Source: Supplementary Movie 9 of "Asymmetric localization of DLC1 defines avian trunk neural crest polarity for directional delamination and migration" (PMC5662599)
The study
The authors examine RHOA activity and its regulator DLC1, a RhoGAP, in chick trunk neural crest cells. They electroporate the neural tube of chick embryos, culture neural tube explants on fibronectin, and film cells that leave the explant.

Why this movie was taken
It is the DN-DLC1 condition of a set that also includes vector control and DLC1 overexpression. DN-DLC1 is a truncated DLC1 without its RhoGAP and START domains, designed as a dominant negative. The cell also carries a single-chain RHOA FRET biosensor. Pseudocolour shows the FRET/CFP ratio, a readout of RHOA activity; no colour scale is visible in the frames supplied, but warm colours presumably mean a higher ratio. Beads soaked in SDF-1, a chemoattractant, were placed beside the explant; the arrow labelled "SDF-1 direction", absent from the first frame, points to that side. Single panel, confocal, 38 s between images, 1862 s (about 31 min) in total; no printed clock. The file may hold or repeat images. Scale bar length is not printed (50 µm in the matching figure).

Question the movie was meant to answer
With DN-DLC1 expressed, how is RHOA activity distributed in the cell over time, and what do the cell's shape and position do relative to the SDF-1 source?

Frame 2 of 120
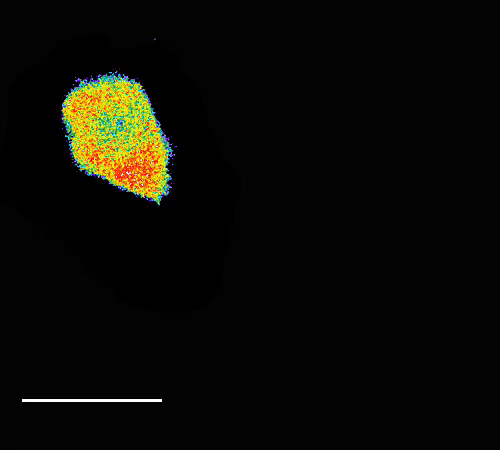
This is a single trunk neural crest cell on fibronectin, a cell type that leaves the neural tube and crawls to distant targets. In migrating cells generally, RHOA cycles between an active GTP-bound form and an inactive GDP-bound form. Active RHOA drives actomyosin contraction through ROCK and mDia-dependent actin assembly, so where it is active helps decide which end protrudes and which retracts. DLC1 is a GAP that speeds GTP hydrolysis and so switches RHOA off locally. DN-DLC1, lacking the GAP domain, probably competes with endogenous DLC1 for its binding partners or sites. The test is whether the cell can still keep RHOA activity polarised and move toward SDF-1, which probably signals through CXCR4, a receptor that guides trunk neural crest cells to their ganglia in chick (PMC7847855).

At the start the cell is broad, roughly 50 µm long if the bar is 50 µm, with one blunt end and one tapering to a short point. RHOA activity appears high through most of the cell body, strongest near the tapered end but also raised along the opposite side. The low-ratio central patch may be the nuclear region, and the low rim is unreliable where thin edges give little signal. So activity is uneven but not confined to one pole. Without motion or the SDF-1 arrow, neither end can yet be called front or rear.

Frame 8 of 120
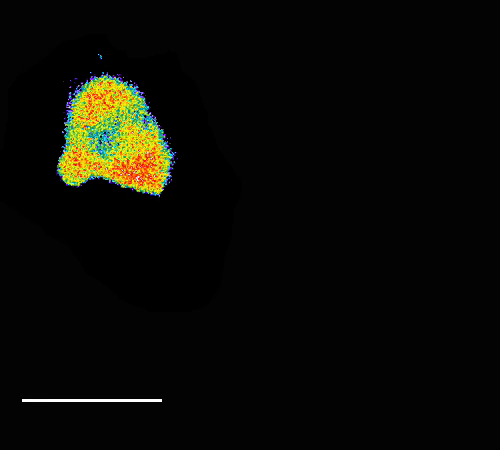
The cell keeps pushing out and withdrawing lobes at different places on its edge, without choosing a lasting front or leaving its spot. The blunt end extends a lobe, then takes it back within a couple of images. The tapered end bulges briefly, a neighbouring flank swells, and a new rounded lobe finally forms beside the tapered end, leaving a concave edge between them.

RHOA activity stays strongest near the tapered end throughout, yet the ratio is also fairly high in the lobes elsewhere, so the activity peak doesn't predict where the edge moves. Widespread RHOA-driven contractility, perhaps less restrained by DLC1, could cause such rounded, short-lived lobes by raising cortical tension. They may be blebs or brief lamellipodia, which a ratio image cannot separate without actin or membrane labels.

The low-ratio patch shifts, and a second one appears along the flank, so calling it the nuclear region was too simple. No SDF-1 arrow is shown yet, so directional bias can't be judged.

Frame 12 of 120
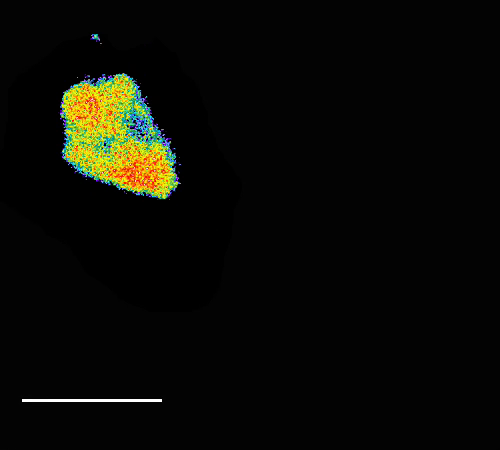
The cell takes back the lobe it had just made beside the tapered end and starts reshaping its blunt end, so it is still remodelling its edge rather than moving off. The lobe persists at first, sharpens into a side projection as the concave edge next to it fills in, and is then withdrawn, leaving a flatter flank. The blunt end then divides into two small bulges.

RHOA activity is raised in the lobe before it withdraws and looks somewhat lower there afterwards. That fits RHOA-driven contraction pulling it in, but the tapered end has a higher ratio and hardly moves. Probably adhesion to fibronectin holds that end, so contractility alone doesn't decide what retracts.

The low-ratio patch on the opposite flank grows while the central one shrinks. RHOA may be less active there, but speckled, weak signal from a thin region could look the same. With no arrow shown, response to SDF-1 remains untested.

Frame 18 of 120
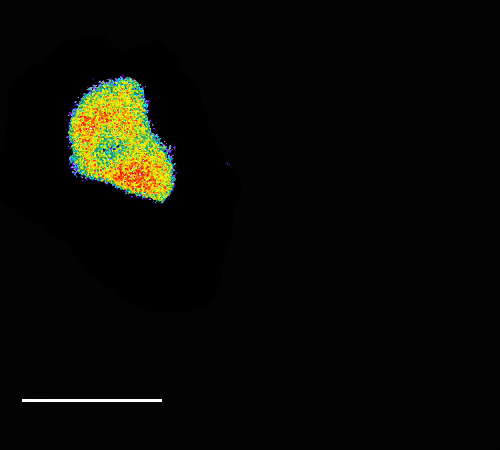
The cell's blunt end alternates protrusion between its two corners, while the tapered end stays put, so the cell changes shape without travelling. The corner on the flank with the low-ratio patch swells first as its partner flattens. The opposite corner then pushes out a broad lobe and withdraws it by the next image, as the first corner extends again. The end finishes rounded, with a concave flank. Probably the two sites compete for actin and membrane, or contraction at one drives cytoplasm into the other.

RHOA activity is high in both larger lobes while they are out. In the second, the ratio is modest as the corner emerges and higher at full extension. This could be RHOA building up before retraction, as in blebs of other cells, or a thicker lobe giving better signal.

The flank patch becomes round and speckled, then fades while the central one returns. A vacuole or the nucleus shifting through focus could explain this as well as changing RHOA activity.

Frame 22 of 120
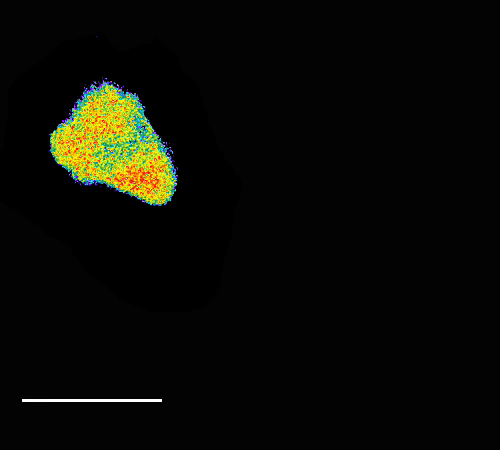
The cell pushes out a new rounded lobe on the flank away from the former concavity, so its main protrusion moves to another site while the tapered end stays anchored. A corner between the blunt and tapered ends swells first, with a notch marking it off from the blunt end. The notch then fills in, and the bulge moves along the flank and reaches further out. Meanwhile the blunt end loses its broad dome and narrows to a peak, and the opposite concavity almost straightens. Probably contraction there drives cytoplasm into the lobe.

RHOA activity, initially low at this corner's rim, becomes high in the lobe while it is still growing, so here a high ratio accompanies extension and not only retraction. The smooth outline suggests a bleb whose bulge travels along the cortex, although a second lobe emerging beside the first would look the same. Cell thickening could also raise the apparent ratio. Activity at the tapered end remains strongest, so the cell has a stable RHOA peak but no stable protrusive front.

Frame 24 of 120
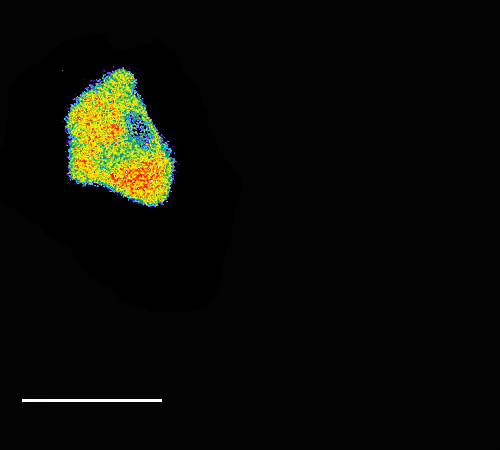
The cell pulls in the flank lobe and shifts protrusion back to the blunt end, first to the corner next to that lobe and then to the opposite one. As the lobe shortens, the adjacent corner swells into a broad bulge, with a shallow notch between them. That bulge then flattens while a narrower, rounded projection pushes out. Probably contraction in one region forces cytoplasm out at the next weak point in the cortex, though independent lobes would look similar.

RHOA activity is high in the broad bulge before it flattens, but only moderate in the new projection. Extension therefore doesn't require a high ratio; activity may build later, or this projection may be too thin to read well. The tapered end still holds the strongest activity and stays in place while becoming blunter.

The flank patch returns as a speckled oval with pixels that lack usable signal. That favours a nucleus or vacuole excluding the biosensor over a true pocket of inactive RHOA.

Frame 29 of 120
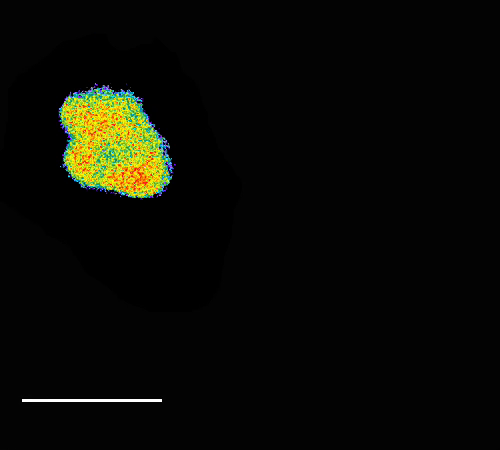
The cell withdraws the narrow projection from its blunt end and pushes out a lobe at the opposite corner, so protrusion switches sides again without the cell travelling. The projection first widens into a peak and then sinks, leaving a flatter end. The other corner emerges with a ragged, low-ratio rim, fills out and becomes a rounded lobe. The flank beside it also bulges, with a notch between the two. Probably cytoplasm is squeezed into weakly supported cortex while the notch stays contracted or adherent.

RHOA activity becomes high inside the new lobe as it matures, repeating the low-then-high sequence seen before. Active RHOA may build up as actomyosin reassembles, as in blebs of other cells, but thickening of a thin edge could also raise the reading.

The tapered end keeps the strongest activity, draws in slightly and rounds up, so its anchoring isn't complete. The flank patch fades without any obvious local retraction, which favours an organelle leaving focus over a RHOA change. SDF-1 direction is still unmarked.

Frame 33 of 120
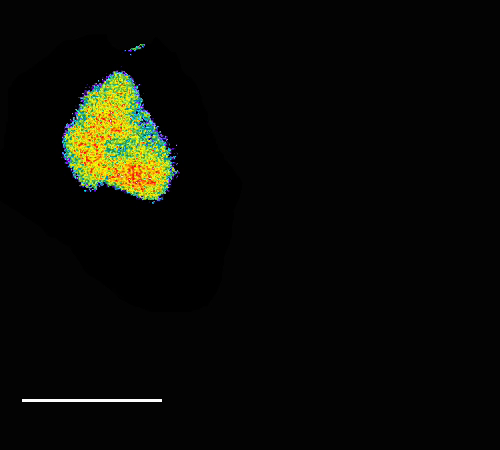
The cell now puts its main protrusion at the blunt end, after one more short-lived lobe on the flank. The corner lobe withdraws and its notch fills in, then the flank below draws to a point and swells into a rounded lobe. Between the last two images that lobe sinks back while the blunt end shoots out roughly 5 µm into a narrow peak. This near-simultaneous exchange fits contraction driving cytoplasm from one outlet to another, though independent lobes remain possible.

RHOA activity is high at the base of the flank lobe but moderate at its tip and in the new peak, again showing that extension doesn't need the strongest activity. The tapered end keeps the RHOA maximum and stays in place, so the peak lengthens the cell without moving it.

The opposite flank caves in beside the returning low-ratio patch; missing pixels suggest thinning as much as low RHOA. A streak beyond the peak could be a thin process, or part of another cell.

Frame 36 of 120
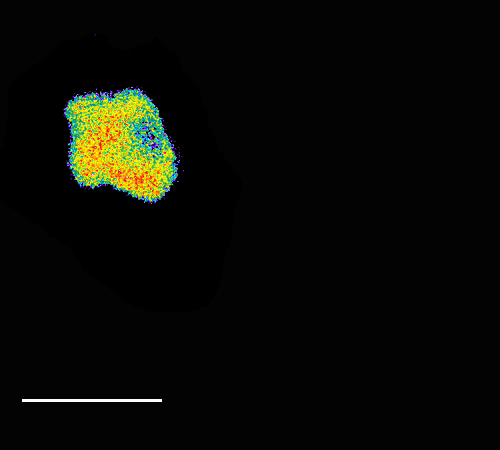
The cell gives up its narrow peak and again splits the blunt end into two competing corners, so even its longest recent protrusion doesn't become a lasting front. The peak first broadens as RHOA activity rises inside it, then shrinks to a small knob with a lower ratio, and by the last image has sunk back about 6 µm. As it goes, the corner on the former flank-lobe side juts out while the flank beneath it draws in. RHOA-driven contraction probably retracts the peak and redirects cytoplasm, though thickening could also explain the brief ratio rise.

The tapered end holds its RHOA maximum and its place, so the cell shortens toward it rather than migrating.

The low-ratio patch is now an oval with signal-bearing cytoplasm on its outer side, while the central patch fades. That weakens my thin-edge reading and favours an organelle excluding the biosensor. The separate streak vanishes, without showing whether it ever belonged to this cell.

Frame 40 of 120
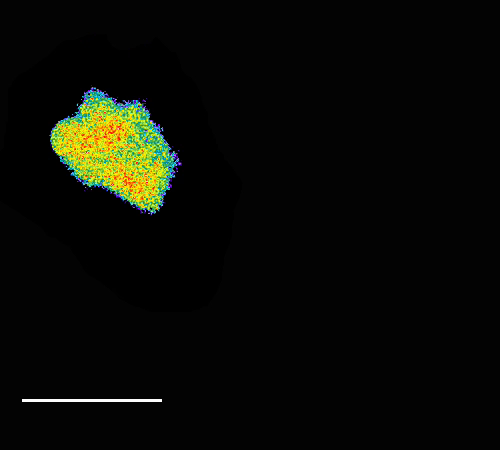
The cell shifts its main protrusion from the blunt end to the flank and pushes the tapered end out too, so it lengthens between these two sites and its centre creeps about 2 µm toward the tapered end. The two blunt-end corners shrink to knobs with a cleft between them. Meanwhile the flank swells slowly, then sends out a broad, smooth lobe about 7 µm further between the last two images. This speed and roundness fit a bleb filled by pressurised cytoplasm, though a fast lamellipodium isn't excluded.

RHOA activity is already high in the flank before it bulges and stays high to near the lobe's rim, unlike the earlier low-then-high lobes. Contraction could be building pressure there, or the lobe may simply be thick enough to read well. The surviving knob has a lower ratio.

The tapered end gradually extends about 4 µm and narrows as its peak ratio falls about 5%, while the zone near the lobe's base holds steady. The two zones are now about equal, because the tapered end loses activity more than the other zone gains it. My picture of a fixed end with a single dominant RHOA maximum was too rigid.

The flank patch loses its speckling and blurs, consistent with an organelle leaving focus.

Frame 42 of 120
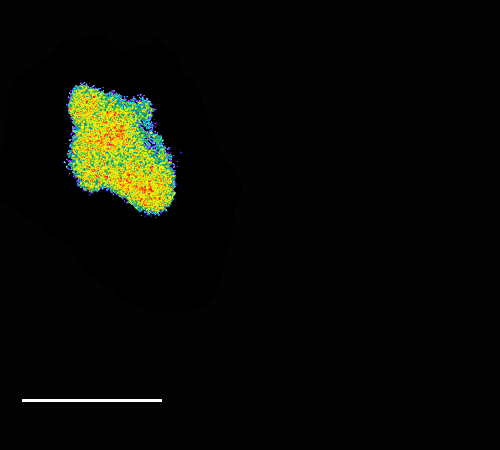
The cell takes back its large flank lobe and pushes out the neighbouring blunt-end corner, again exchanging one protrusion for another without travelling. The lobe holds its place at first, with RHOA activity still high inside and somewhat stronger near its base, then draws in about 6 µm between the last two images. Over that same step the corner, which had been a low-ratio knob, swells into a broad, rounded lobe. This timing fits RHOA-driven contraction emptying one lobe into the next, though the bulge could also have travelled along the cortex.

RHOA activity rises in the corner before its main expansion and is high once it fills, so an increase there doesn't simply mark retraction; thickening could contribute. The tapered end broadens and rounds as its ratio rises nearly to the rim, so its narrow shape was temporary too.

The opposite flank caves in beside the returning speckled patch. Its missing pixels make local thinning or an excluded organelle as likely as low RHOA.

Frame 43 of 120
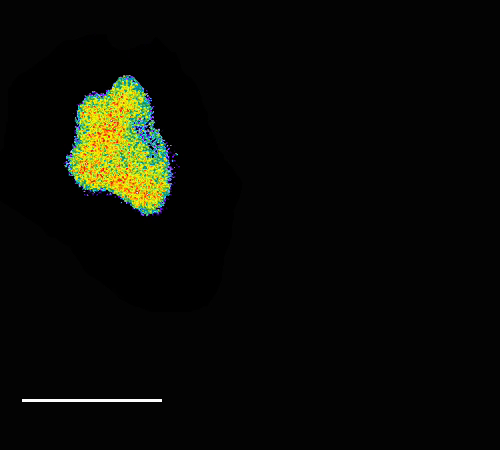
The cell abandons the corner it had just filled and drives a new rounded lobe out of the middle of the blunt end, so protrusion switches site again within a single image interval. The lobe advances about 7 µm in 38 s while the neighbouring corner retreats about 6 µm. That pace, about 11 µm/min, is faster than most lamellipodia and favours a bleb inflated by cytoplasm from the contracting corner, though the bulge could also have slid along the cortex.

RHOA activity was low to moderate at this edge before it moved. Now a high-ratio band from the cell body reaches into the lobe, fading toward its tip. Inflowing, thicker cytoplasm could bring that signal as well as new RHOA activation. The shrinking corner still reads fairly high, which fits contraction.

The tapered end narrows slightly without shifting its tip. The speckled patch persists although the concavity outside it partly fills, which favours an organelle over edge thinning.

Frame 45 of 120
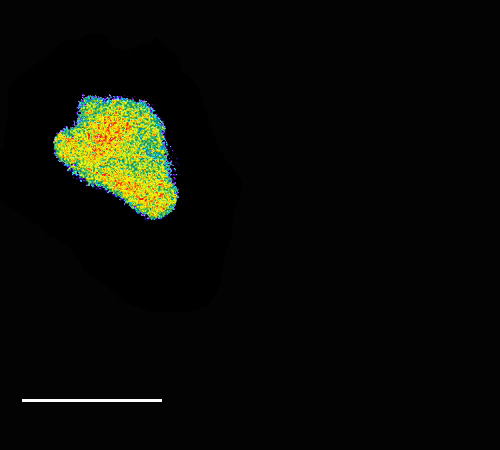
The cell withdraws the lobe it had just driven from its blunt end and sends a rounded one out of the flank instead, so protrusion changes site again without a lasting front. The blunt-end lobe first broadens and sinks 2-3 µm, then flattens by another 5 µm, while the existing flank bulge shifts toward the blunt end and juts out about 5 µm. The flank nearer the tapered end draws in, so the bulge probably travelled along the cortex as cytoplasm was pushed forward, although a new lobe replacing an old one is possible. The tapered end extends 1-2 µm as the blunt end withdraws, so the cell's centre moves nearly 2 µm toward the tapered end: some net movement underlies the shape changes.

RHOA activity concentrates behind the retreating blunt edge and is also high in the flank lobe, while the edge itself reads lower. Contraction in that inner zone could drive the retreat, but cell thickness could contribute. The zone now exceeds the tapered end, so the RHOA maximum has changed sides, by a few per cent.

The speckled patch regains signal as the concavity beside it fills, which weakens my organelle argument and makes local thinning plausible again.

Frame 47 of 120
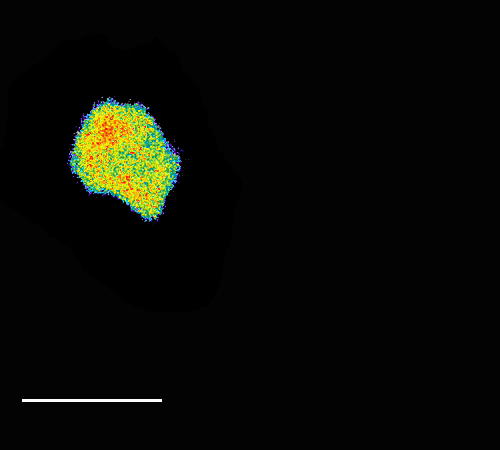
The cell pulls in its flank lobe and becomes more compact, losing about a tenth of its outlined area, while a new bulge forms on the opposite flank, so protrusion now switches across the cell body. The lobe retracts about 6 µm over two images as its notch fills in, and the cell's centre moves about 1.5 µm further toward the tapered end. The tapered end meanwhile narrows on its opposite-flank side without clearly shifting its tip, and the flank just above pushes out about 3 µm. Contraction probably displaces cytoplasm across the cell, though the tapered end's rounded side may have moved up the cortex as a travelling bulge.

RHOA activity intensifies slightly inside the blunt end and along the flank behind the retracting lobe, consistent with contraction there. It stays above activity at the tapered end, now by about a tenth, so the maximum has remained away from that end. Cell rounding and thickening could contribute to the rise. The new bulge has a lower-ratio rim.

The speckled patch shrinks and shifts toward the blunt end as the bulge forms below it, which suits cytoplasm refilling a thin region, though a moving organelle remains possible.

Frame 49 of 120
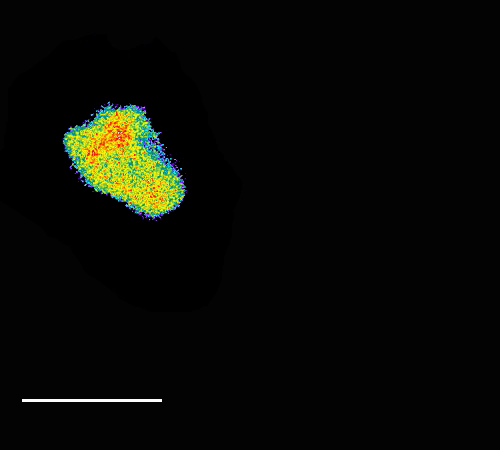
The cell squeezes in at its middle and pushes out at both ends, so it becomes elongated again while its centre moves about 1.5 µm further toward the tapered end. Almost all of the shape change happens in the last step. The bulge on the patch-side flank moves about 10 µm toward the tapered end and merges with it into a broad, rounded lobe, while the flank it leaves caves in. That continuity favours a bulge travelling along the cortex, although it could have collapsed as the tapered end inflated separately. At the blunt end, a corner pushes out about 4 µm as the edge beside it becomes concave.

RHOA activity sharpens into an arc inside the blunt end, behind that concave edge, consistent with contraction drawing it in and forcing cytoplasm into the corner and perhaps toward the tapered end. Activity in the refilled tapered lobe is moderately high but about a tenth below the arc. The blunt end is thus the stronger pole, though too weakly to call it an established rear.

The speckled, low-ratio area now reaches the edge of the caved-in flank, which favours thinning over an organelle.

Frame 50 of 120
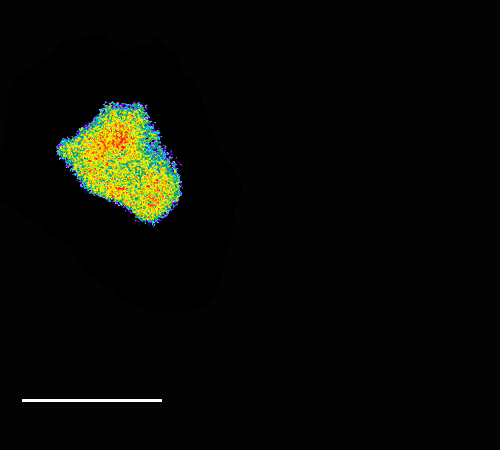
The cell keeps extending the blunt-end corner beside the concave edge, but now narrows it to a small knob, so this protrusion lasts another image without widening into a front. The corner's tip reaches about 3 µm further and slides slightly toward the tapered end, while the edge on its other side draws in by a similar amount. Part of this "extension" may therefore be retraction sculpting the corner around a point held to fibronectin, rather than new outgrowth.

RHOA activity in the arc behind that edge becomes slightly weaker and more diffuse. That could mean contraction is easing after pulling the edge in, although a change in thickness could also lower the ratio. The knob reads lower than the broad corner did.

The tapered end keeps fairly high activity and its tip advances about 2 µm as its side draws in. The corner's growth is sideways, so the cell becomes broader for its length rather than longer. The arc remains stronger than the tapered end.

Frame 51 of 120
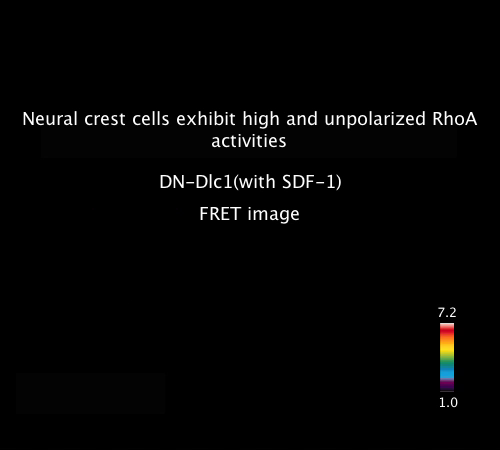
No cell is visible in this frame, a title card stating the authors' conclusion that RHOA activity is high and unpolarised, so there is no new behaviour to read. The movie opened with a card too, leaving 49 cell images, which at 38 s each match the stated 1862 s. The recording has probably ended, and any cell shown next may be a replay.

The card's scale, 1.0 to 7.2, confirms that the warm end means a higher FRET/CFP ratio. Most of the cell interior last read about 3.7 to 5.5, with the inner arc at the top of that range and the rim about 2.4. The vector-control movie of this set uses a scale of only 1.0 to 2.4, and that cell averages about 1.5 with its side away from SDF-1 steadily higher. The DN-DLC1 cell therefore reads much higher, if acquisition and processing were the same, although the same colour means different ratios in the two movies.

"Unpolarised" is approximate. The tapered end led by about 15% at first and the other half leads by about 10% at the end, so activity is broad with a weak, movable bias. Repeated, short-lived lobes accompanied it, plausibly because weakened DLC1 action leaves contractility poorly confined. The cell has also crept about 10 µm toward its tapered end, two thirds of it in the last 9 min. Whether that is a response to SDF-1 remains unjudged without the arrow.

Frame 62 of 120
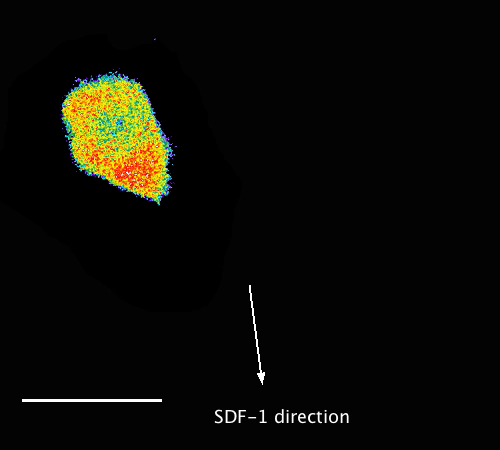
The cell is back in the configuration it had at the start, with a blunt end, a short-pointed tapered end and a low-ratio central patch. This is a replay rather than recovery after the last images, so it adds no new behaviour. What it adds is the SDF-1 arrow, which shows that the tapered end faces the source, within about 20-30° of the cell's long axis.

The early RHOA maximum therefore sat at the SDF-1-facing end, with activity also raised at the far end. In polarised migrating cells, high RHOA-ROCK signalling is typical of the rear (PMC7380942), and in the vector-control movie of this set the higher RHOA activity stays on the side away from SDF-1. This cell began with the reverse bias. Contractility at the facing end could have hindered a stable front there, probably because DN-DLC1 weakens local RHOA inactivation. Many lobes came from the blunt end, facing away from SDF-1, or from the flanks.

Yet the cell's centre had moved about 10 µm toward the source by the last image, against about 37 µm for the control cell over the same time. That suggests a weak or slow directional response rather than none, though one cell cannot show DN-DLC1 caused it.

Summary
DN-DLC1 is designed to block DLC1, which switches RHOA off. Less restrained RHOA should raise actomyosin contraction, but this movie doesn't measure contraction. RHOA activity is broadly high, with a peak near the tapered, SDF-1-facing end at the start (frame 2, 0 min), still there at about 13 min (frame 22). By 24 min (frame 40) a second high zone equals it, and from about 27 min (frames 44-45) the strongest activity lies in the half toward the opposite, blunt end. Meanwhile the cell repeatedly pushes out and withdraws rounded lobes at the blunt end and flanks, advancing 5-7 µm within one 38 s interval in about ten of the 48 intervals, without keeping one front. It elongates briefly at 30 min (frame 49) and broadens again in the last image (frame 50, 30.4 min); later frames are a title card and a replay.

Under these shape changes the cell drifts toward SDF-1. Its centre moves about 3 µm in the first 21.5 min (frames 2-36), then about 6.5 µm in the last 9 min (frames 36-50). Between frames 2 and 47 the blunt end drew in about 9 µm and the tapered tip advanced about 6 µm.

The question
The movie answers partly. RHOA activity is high through most of the cell body, without a fixed pole, but it is not uniform: its peak changes halves (frames 2, 22, 40, 47). The interior averages 4.5-4.9 on a 1.0-7.2 scale. In the vector-control movie, shown on a 1.0-2.4 scale, the cell averages about 1.5 and keeps the higher activity on the side away from SDF-1 for the full 31 min. If acquisition was the same, the DN-DLC1 cell has much higher, less stably polarised activity. Its shape changes constantly, with no lasting front. Its centre moves about 10 µm toward SDF-1 in 30 min, 0.3 µm/min on average; the arrow in frame 62 gives the direction. The control moves about 37 µm, stretched out with a sustained leading protrusion. The DLC1-overexpressing cell moves about 6 µm, with low, even activity. So movement is impaired but not absent or clearly misdirected. Stage drift isn't excluded because no fixed landmark is visible. One cell per condition cannot establish that DN-DLC1 caused these differences.

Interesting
First, the RHOA peak changes ends mainly because the SDF-1-facing end loses activity (peak ratio about 6.0 to 4.9), while the far half barely rises (5.2 to 5.4). Most of the drift toward SDF-1 follows or accompanies the change. The cell may be releasing a contractile brake at its facing end rather than building a strong rear. Bleaching could explain part of the general decline (interior mean 4.9 to 4.45) but not the reversal; thickening could mimic some of it. I am confident of the shift and unsure of its meaning. Test with repeated cells, a non-responsive biosensor and CXCR4 inhibition.

Second, lobes often grow as others retract, including a 7 µm advance within 38 s beside a 6 µm retreat (frames 42-43). Contraction may drive cytoplasm into successive blebs. The exchange is fairly clear, the mechanism a guess. The DN-DLC1 cell in the Lifeact movie of this paper instead keeps one actin-rich end for about half an hour and then rounds up, so lobe switching may not be general. Film membrane, F-actin and myosin every few seconds, then inhibit ROCK.

Third, RHOA activity is high in some growing lobes and moderate in others, so extension doesn't need one fixed level. Lobes may differ in type or in stage of cortex reassembly. In fibroblasts too, RHOA is low in protrusions driven by PDGF but stays on in those driven by ROCK inhibition (PMC4766498). Confidence is low because thin edges read poorly. Co-image the biosensor with membrane and actin, correcting for thickness.

